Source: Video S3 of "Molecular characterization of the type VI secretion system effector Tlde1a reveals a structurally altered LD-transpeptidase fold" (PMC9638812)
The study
Tlde1a is a Salmonella Typhimurium effector protein that acts on peptidoglycan, the bacterial cell wall. The authors study its structure and change single amino acids to test which ones matter for its activity. They express each version in E. coli and film the cells.

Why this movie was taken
It is one of ten movies, one per version of the protein (wild type, a catalytic-cysteine mutant and eight other point mutants). Here E. coli carry plasmid pBRA SP-Tlde1 D40A (aspartate 40 changed to alanine), with a signal peptide that sends the protein to the periplasm. Cells were grown with glucose (repressed), then spotted on an LB-agarose pad with 0.2% L-arabinose (induced) and streptomycin, at 30 °C. Single panel, greyscale; a phase-contrast 63x oil objective was used and no fluorescent marker is mentioned. Images every 15 min for 17 h; printed clock in hours:minutes, 00:00 to 17:00. Scale bar 5 µm. The exact strain is not stated for the time-lapse (DH5α was used for the plate assays).

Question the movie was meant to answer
How do growth, division and cell shape proceed over time in E. coli producing this variant?

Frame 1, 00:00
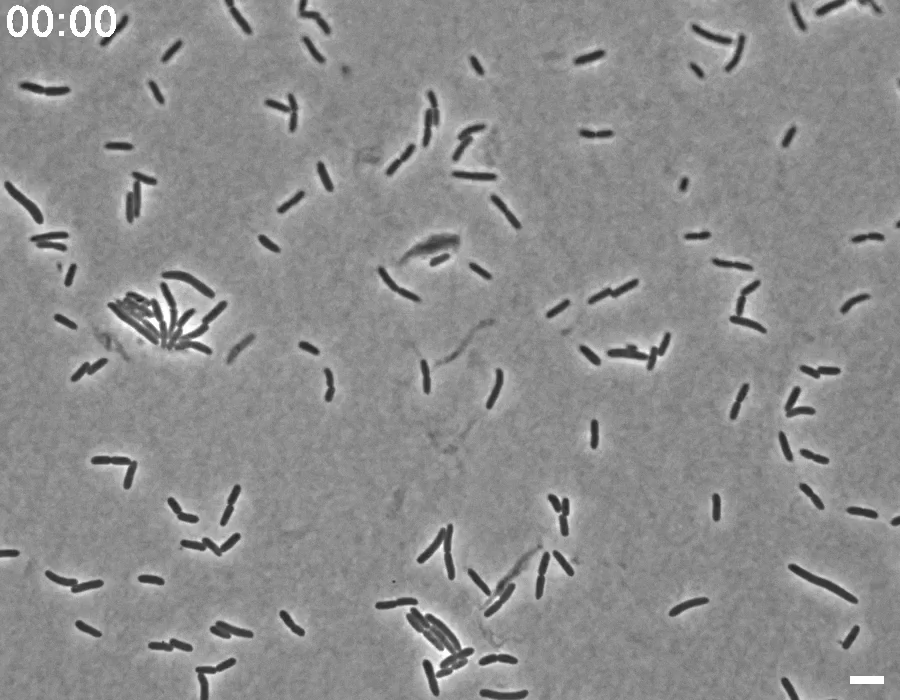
These are E. coli cells whose shape depends on a peptidoglycan mesh in the periplasm, made of glycan strands cross-linked by short peptides. A growing rod inserts new wall along its sides, then builds a septum at midcell and splits, so wall synthesis and cutting must stay balanced against turgor. Earlier work describes Tlde1a as an L,D-transpeptidase-like enzyme that uses a catalytic cysteine to trim the tetrapeptide stems or swap their terminal D-alanine, probably depleting the donors needed for L,D-cross-links. The signal peptide exports it to the wall, and arabinose now relieves the glucose repression. The experiment asks whether the enzyme still harms cells once aspartate 40 becomes alanine: an active variant could cause swelling, blocked division or lysis, while an inactive one should permit ordinary microcolonies.

At 00:00 the population still looks like repressed, healthy E. coli, as expected before much protein can accumulate. Most cells are uniformly phase-dark, straight-sided rods a few micrometres long, so their envelopes hold dense cytoplasm. Many are constricted at midcell or joined end to end, evidence of recent division. A few are longer, and some pale, stretched remnants are probably cells that died before filming, so they say little about D40A.

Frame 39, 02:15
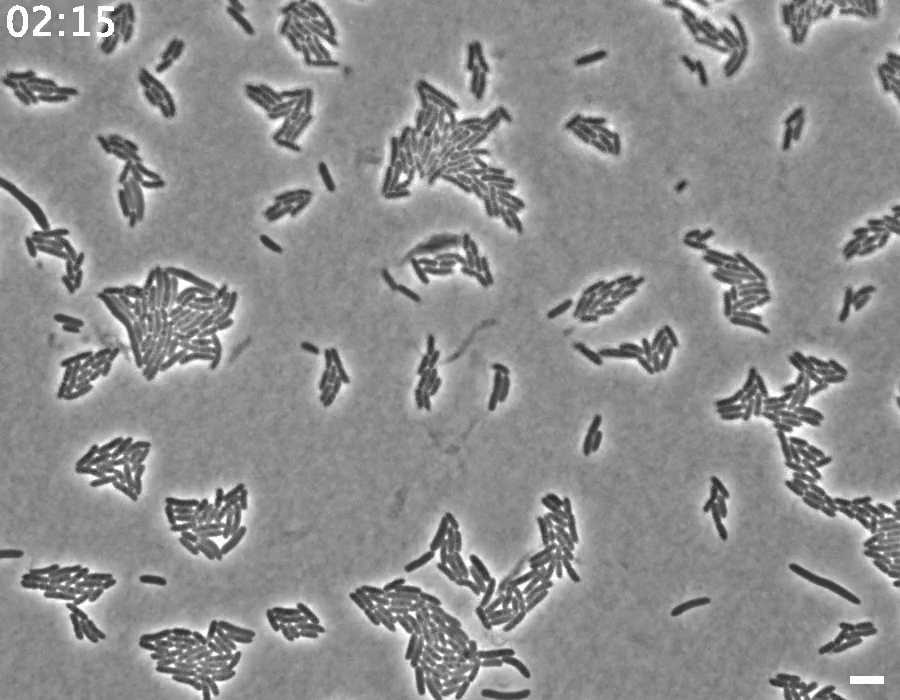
Most cells now elongate and divide repeatedly: one isolated rod becomes a pair by 00:45 and a cluster of about six by 02:15, and small isolated colonies take about an hour to double in area. Wall insertion, septum building and daughter separation are therefore still working together. Daughters often slip alongside each other after division, and continued growth packs them into aligned, mostly flat microcolonies. They remain straight rods of even width, with no obvious swelling or bursting. That would fit weakened D40A activity, but export may still be too low to exhaust the wall's reserve, so it is too early to call the variant harmless: in the companion movies, cells making the wild-type effector and the catalytic-cysteine mutant grow just as well at this stage. The paler look inside dense colonies may be phase-contrast shading from crowding.

A minority behave differently. Several short rods and one long cell barely grow but stay phase-dark, so they seem arrested rather than lysed. They lag from the start, and similar idle rods are present in the catalytic-mutant movie, so the active enzyme is not needed to arrest them; streptomycin acting on plasmid-free cells, or prior damage, is a plausible cause. Another long cell at the edge lengthens without visible division. The pale remnants never grow, supporting the view that they were already dead.

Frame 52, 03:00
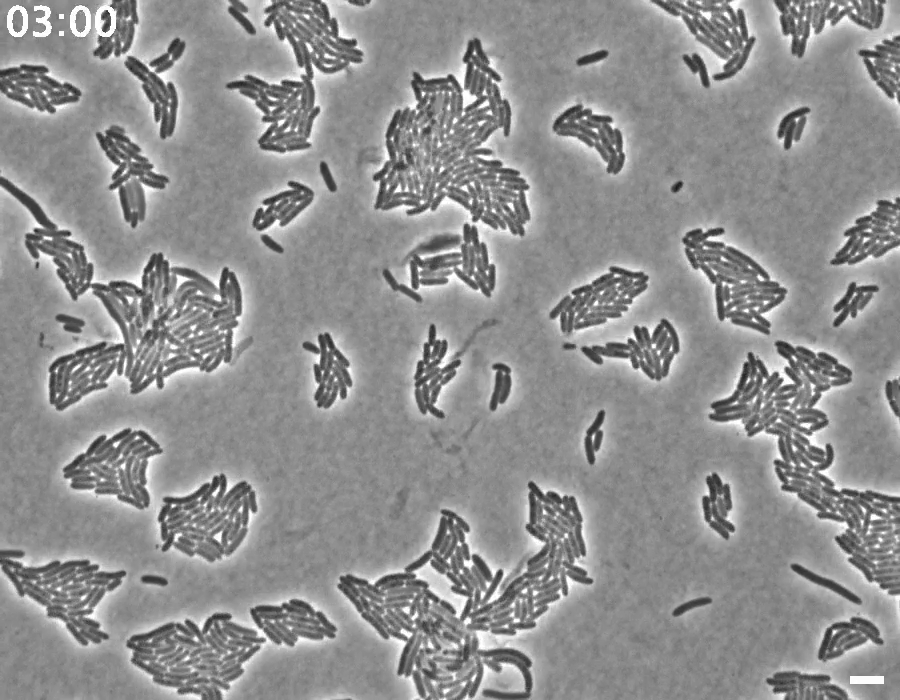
The D40A-expressing cells are still building wall and dividing at full pace three hours into induction, but crowding now shapes their colonies. Small isolated microcolonies grow roughly 1.6- to 2-fold in area during these 45 minutes, no slower than before and similar to colonies of the catalytic-cysteine mutant in its companion movie, so growth shows no toxicity yet. Neighbouring colonies merge. Darker patches appear inside the largest colonies from about 02:45, probably where cells squeezed by their neighbours' elongation ride up into a second layer and overlap.

Nearly all cells remain phase-dark rods of even width, with no clear swelling or lysis, which still fits a wall that withstands turgor. A few bend: one at a colony edge becomes hooked, and long cells beside a lower colony curve round and lengthen without visible division. Pushing or adhesion could bend them, and a few filaments cannot be pinned on the enzyme. The isolated arrested cells have not resumed growth.

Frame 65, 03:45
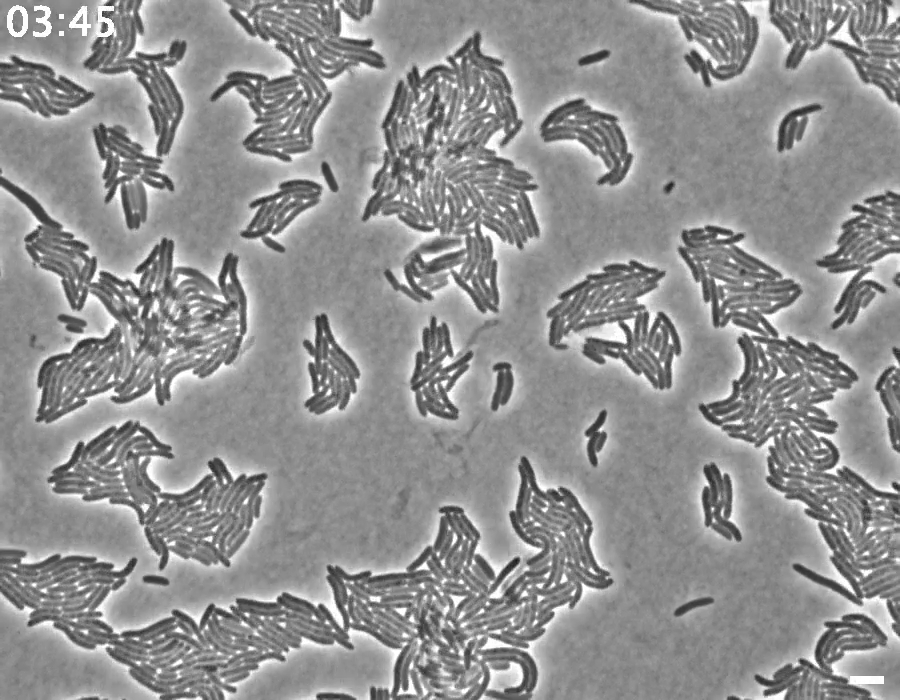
The D40A-expressing cells are still adding side wall, but division now seems to lag behind elongation. In a small isolated cluster, about five rods lengthen and bow with little gain in number over 45 minutes, and a neighbouring trio grows a long, bent member. Longer, gently curved cells also become common along colony edges, where growth against packed neighbours may buckle them. Colony growth slows for the first time: isolated colonies gain about 1.3- to 1.6-fold in area, against 1.6- to 2-fold in the previous 45 minutes, though more overlap inside the largest ones hides some growth.

Widths stay even, so the wall still mostly holds turgor. However, one cell on the lower edge of a mid-sized colony appears pale and smeared at 03:15, then fades, probably from lysis. Residual D40A activity is probably beginning to upset septum building and wall integrity. Crowding, streptomycin or expression load alone is less likely, because cells of the catalytic-cysteine mutant stay short and straight at this time in equally packed colonies of their own movie. The isolated arrested cells remain inert.

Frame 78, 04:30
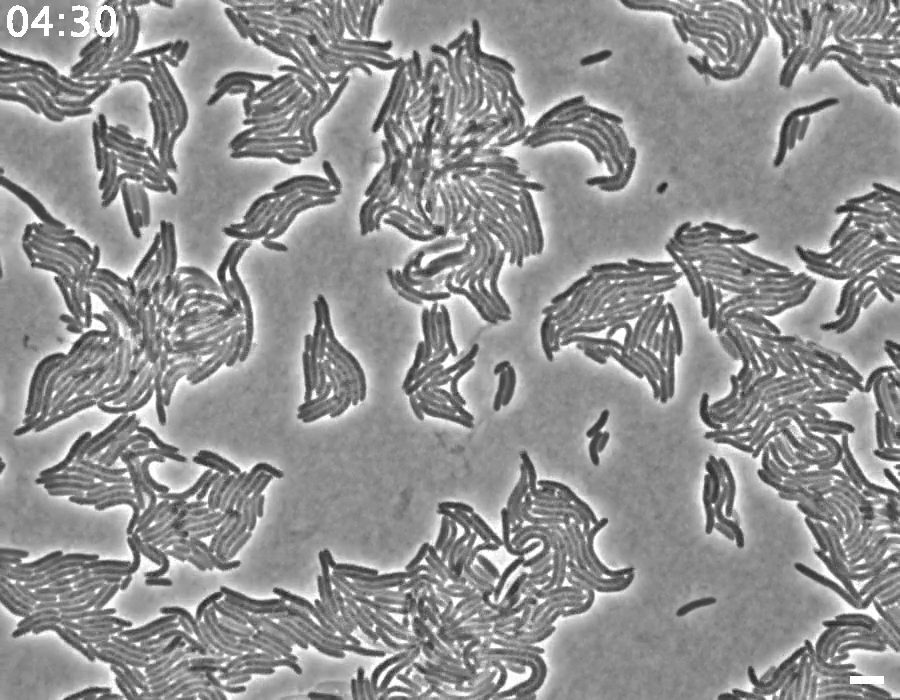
Elongation without matching division is now the common behaviour in D40A-expressing cells, so wall is still inserted along their sides while septum formation or daughter separation lags. A roughly triangular small colony stretches by about a quarter, mainly through longer rods, and the open sides of larger colonies fill with long, bowed cells. Where growing neighbours or curved colony edges confine them, the rods bend into arcs and hooks, probably by buckling, since their width stays even.

Growth is uneven: a nearby pair hardly lengthens, and the isolated arrested cells remain inert. A few cells also turn pale between 04:15 and 04:30 along the edges of one merged colony and in a small cluster beside it. On the edge of that merged colony a pale oval body, broader than a rod, appears beside a dense cell at 04:15 and is longer by 04:30, probably cytoplasm bulging through a wall breach. Loss of phase-dark cytoplasm elsewhere suggests leakage or lysis. This strengthens the case for residual D40A activity harming the wall: in the companion movie of the catalytic-cysteine mutant, cells at this time are still short, dense and dividing, so streptomycin and arabinose alone do not explain it.

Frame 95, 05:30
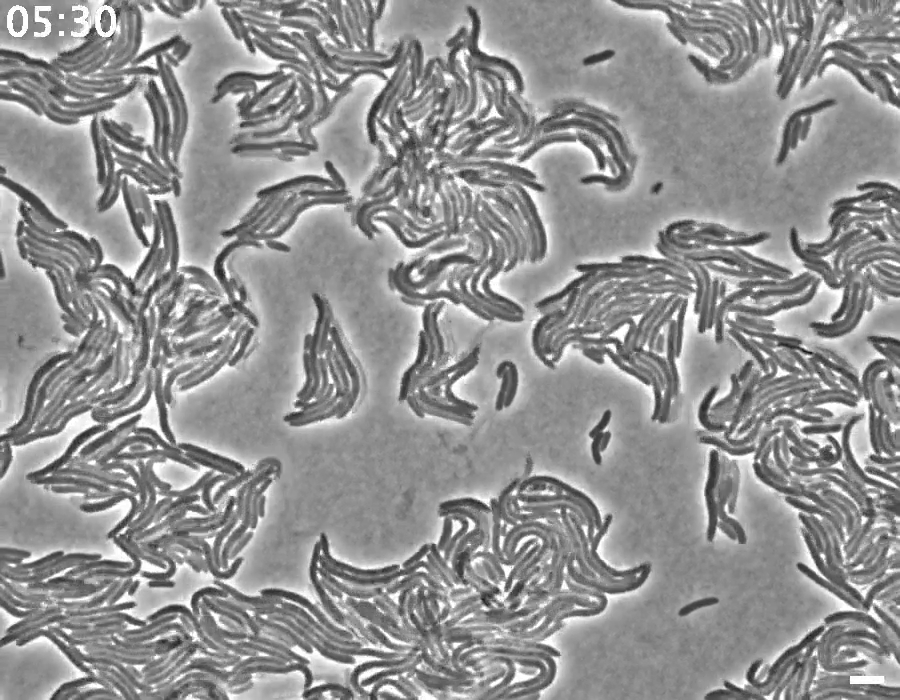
The growing D40A cells are now failing at the wall: lysis spreads from scattered cells to many colonies, and net expansion nearly stops, with occupied area rising only about 5% in the hour. In the small cluster of long rods beside the large merged colony, the cells on one side widen and pale by 04:45 and are ghosts by 05:30, while an adjacent rod stays phase-dark. The cell projecting from the top of the lower colony fades similarly around 05:00, leaving a faint remnant. Such loss of dense cytoplasm implies envelope rupture or leakage. Ghosts and gaps now loosen the packing of colonies that were solid sheets.

Many survivors are long and bowed, but the typical width of dense cells has not yet changed, so only individual cells give way to turgor at this stage. The inert single cells remain dark, suggesting that damage depends on growth or expression. Residual D40A activity now seems much more likely than a harmless variant: the catalytic-cysteine mutant, in its own movie, keeps spreading as packed short rods through this hour.

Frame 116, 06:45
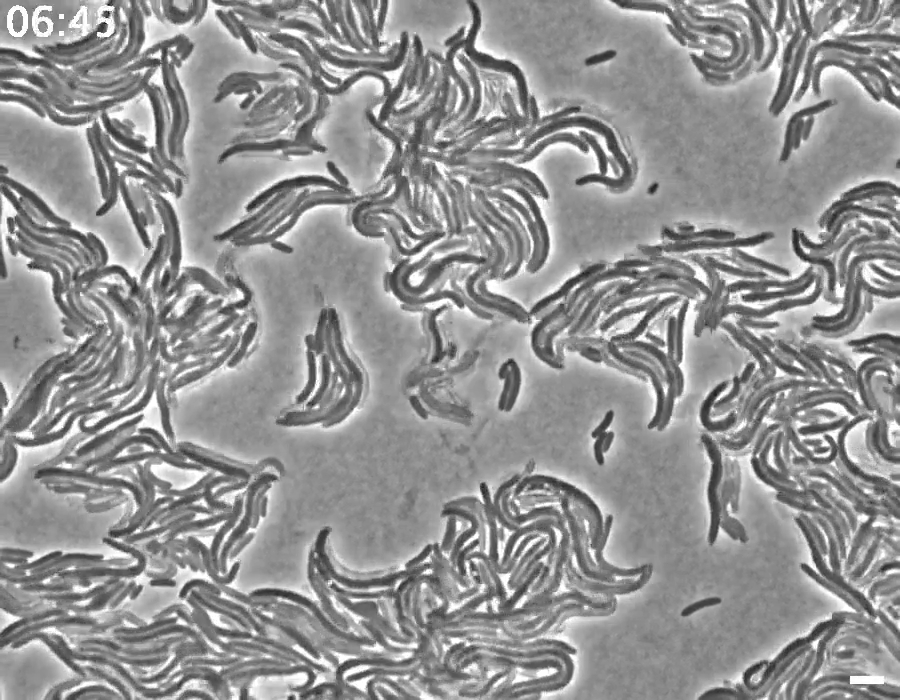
Lysis now roughly balances growth among the D40A-expressing colonies: the area they occupy hardly changes while cells disappear from within. In the V-shaped cluster between the central colonies, several cells collapse by 05:45, leaving pale remnants and fine strands, perhaps envelope debris or spilled DNA; by 06:45 little dense cytoplasm remains. The triangular colony keeps its dark rods longer, then loses its upper tip by 06:45. In the colony to the right of centre, gaps widen as neighbouring cells fade. Loss within individual 15-minute intervals suggests sudden envelope failure, though in scattered cells rather than in synchrony.

Survivors are beginning to thicken, which strengthens the case for a wall yielding to turgor. Some stay bowed beside new gaps, so their curvature may have been built into the wall during confined growth. The isolated non-growing cells remain dark and intact, fitting damage that requires growth or expression. D40A probably retains toxicity, since the catalytic-cysteine mutant shows no such ghosts in its companion movie.

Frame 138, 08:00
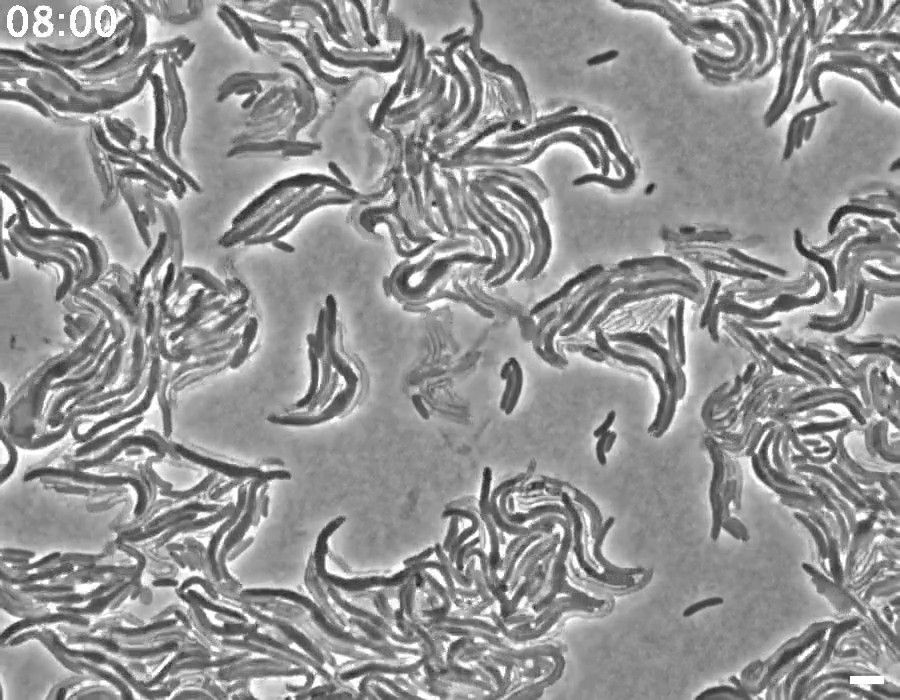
The D40A-expressing population keeps losing cells one by one, while survivors still add some wall and thicken. The last long dark cell in the V-shaped cluster becomes a frayed ghost between 06:45 and 07:00, leaving one short dense stub, and the tail of the central colony pales by 07:30. Near that tail, a rounded, pale grey body appears at the neighbouring colony's tip by 07:15 and persists. It is probably a bleb or wall-deficient remnant pushed through a local breach, giving more direct evidence that the wall is failing under turgor.

In the triangular colony, outer rods fade to ghosts, yet survivors extend slightly at both ends, so elongation has not stopped. Some remaining rods are broad and uneven, including one bulging rod in the chain to the right of centre, which suggests patchy weakening. Isolated non-growing cells still stay dark. This supports residual D40A toxicity; streptomycin or expression stress alone is unlikely, given the healthy growth of the catalytic-cysteine mutant in its own movie.

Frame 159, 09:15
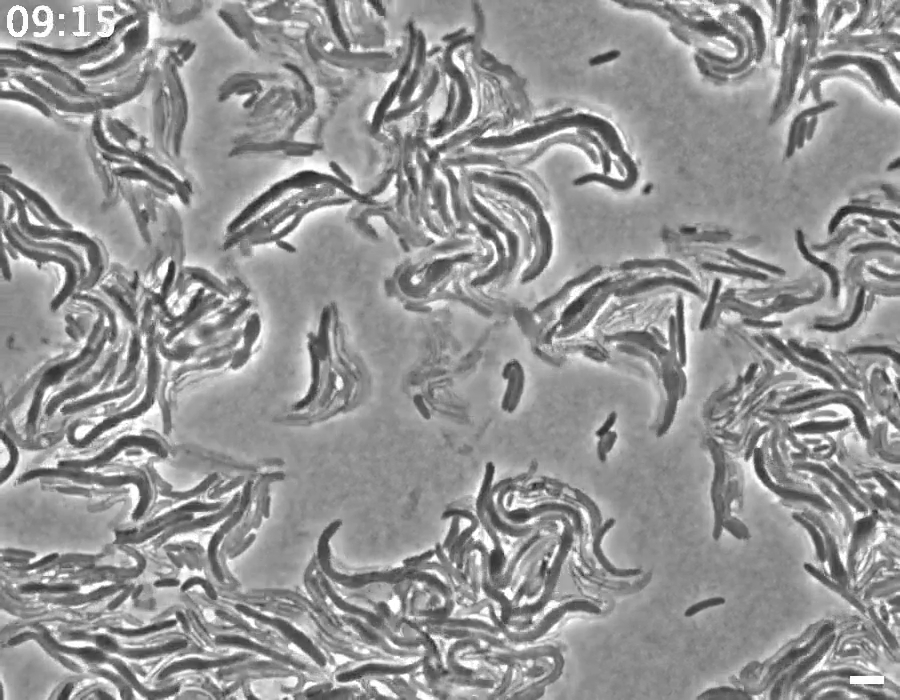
The D40A-expressing cells lyse one at a time but at a faster rate, with little net growth left to replace them. The triangular colony's outer right and lower rods stay dense until 08:15 but are ghosts by 08:30. The long rod bridging the top of the lower left-hand colony stays dark through 08:45, then is a faint outline by 09:00. Such abrupt loss after hours of survival suggests that each envelope holds until a local breach empties it. Many ghosts keep their rod outline, so much of the wall probably remains as a casing rather than being digested throughout.

A rounded grey body appears beside a rod in the lower colony at 08:30 and is gone by 08:45, with paler cells there by 09:00; it was probably a short-lived bleb. Survivors are now typically about a third wider than the starting rods, and several are locally bulged, consistent with patchy weakening.

In the small isolated trio right of centre, one cell becomes paler and broader between 08:30 and 09:00. This trio arose from a single rod that divided twice and then stalled by about 03:30, so it had grown under induction; stalling does not guarantee survival. Cells that never grew remain dark.

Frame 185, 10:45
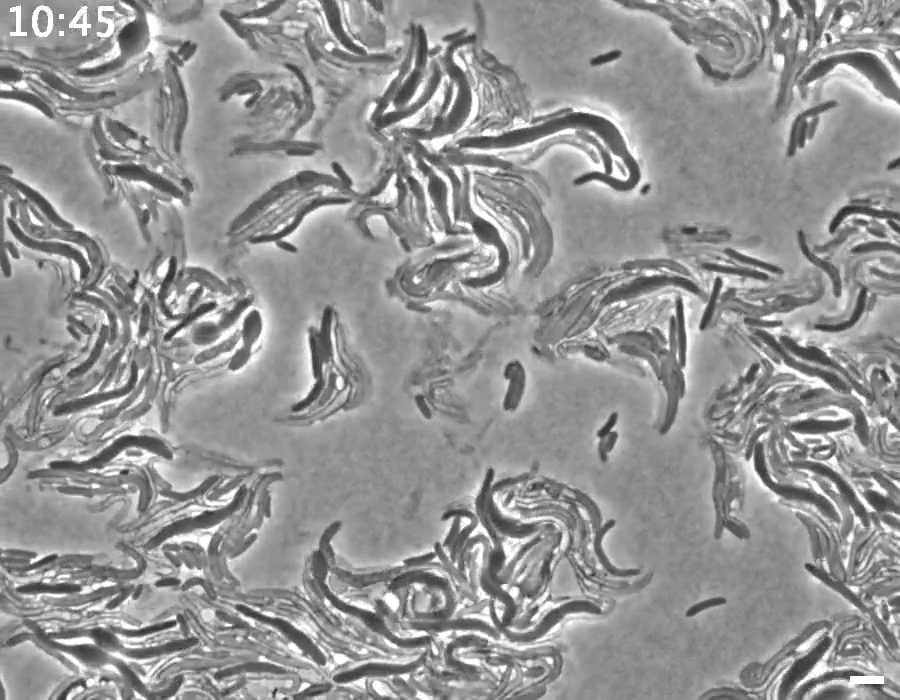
The D40A-expressing cells now show more clearly how they fail: the wall gives way locally, the cell bulges there, then it empties. In the left-hand colony, a thick rod that has a dark swelling partway along at 09:15 keeps and broadens it through 10:15 and is a ghost by 10:30. In the leaf-shaped cluster beside the central colony, the upper rod stays dense with a widened shoulder until 10:15, then pales along its length by 10:30, with the shoulder set off as the darkest remnant. Turgor probably stretches weakened wall patches until one tears, while the surrounding wall persists as a rod-shaped casing.

Not every cell warns this way: a hooked rod in the left-hand colony empties by 09:30 without obvious bulging. Several short cells in that colony's rounded lobe become oval yet remain dense, so a stretched wall can hold for an hour or more. The long arched rod of the central colony also thickens, implying that wall synthesis continues. Most isolated non-growing cells remain dark. Residual D40A toxicity remains the best reading; the catalytic-cysteine mutant's cells do not swell or empty in their own movie.

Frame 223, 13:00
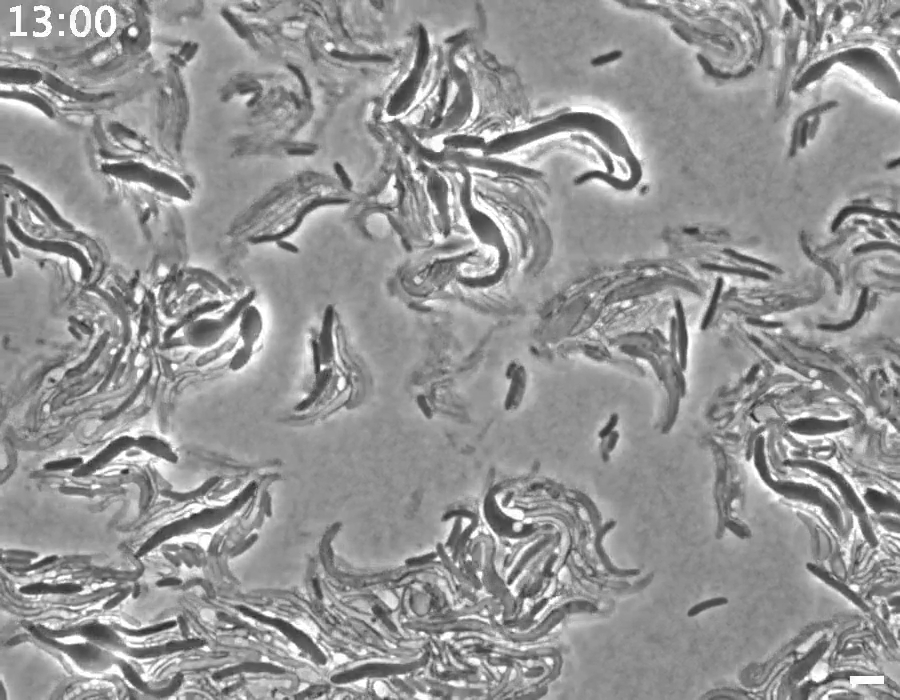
The D40A-expressing cells are still lost singly, including some of the thickest survivors, while a few others divide late. In the lower colony, the long, thick filament on the left stays dense until 11:15 but is a pale casing by 11:30; a nearby bent filament holds until 12:45, then empties by 13:00. The swollen cell at the upper-left edge has already paled by 11:45 and fades slowly from there, and the arched rod right of centre pales from about 12:15 to a grey casing by 13:00.

In the rounded lobe of the left-hand colony, one cell swells further into a lemon shape and stays dense, so a stretched envelope can hold for hours before it tears, if it does.

The long bowed cell just below that colony now appears as three dense segments, with its short end piece stepped aside from the rest. A short piece at the inner end of the central arched rod likewise separates and slips sideways by 12:45, which fits true daughter separation better than kinking, though breakage could look similar. Division therefore seems impaired rather than abolished. Most isolated non-growing cells remain dark. Residual toxicity still fits best.

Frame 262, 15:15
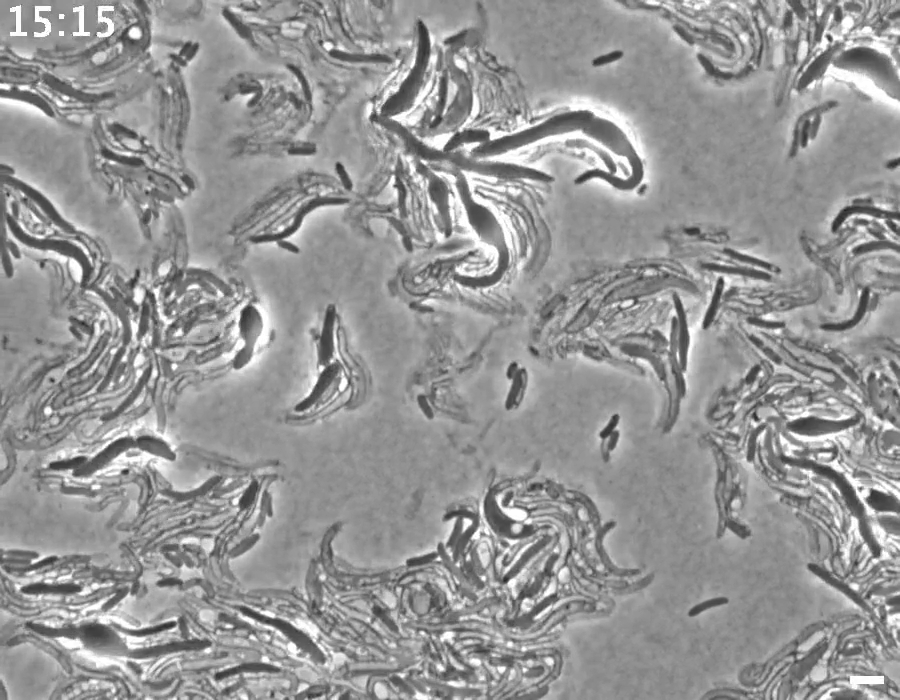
The D40A-expressing population is now mostly losing its swollen survivors, with little growth to replace them. The lemon-shaped cell in the left-hand colony's rounded lobe stays dense through 15:00 but is a ghost by 15:15; its bulged neighbour still holds. The thick rod above that colony empties between 13:45 and 14:00, and a long filament in the right-hand colony between 14:45 and 15:00. Stretched walls can therefore withstand turgor for hours, then fail within a single imaging interval.

One thick rod below the left-hand colony shows a slower sequence. At 14:00 it is dense, with one end set off as a separate segment; a dense bulge stands out from its side at 14:15, a broad grey body spreads there from 14:30 to 15:00, and by 15:15 only faint casings are left. Cytoplasm enclosed by membrane probably escaped through a wall breach before the membrane burst. The end segment stays dense, so a late septum probably isolated it from the leak.

Late division continues elsewhere: the short piece beside the central arched filament splits in two by 15:15, and a notch forms at that filament's widest bend from about 14:45. The central bulged filaments persist, as do most isolated non-growing cells. Residual toxicity remains likely.

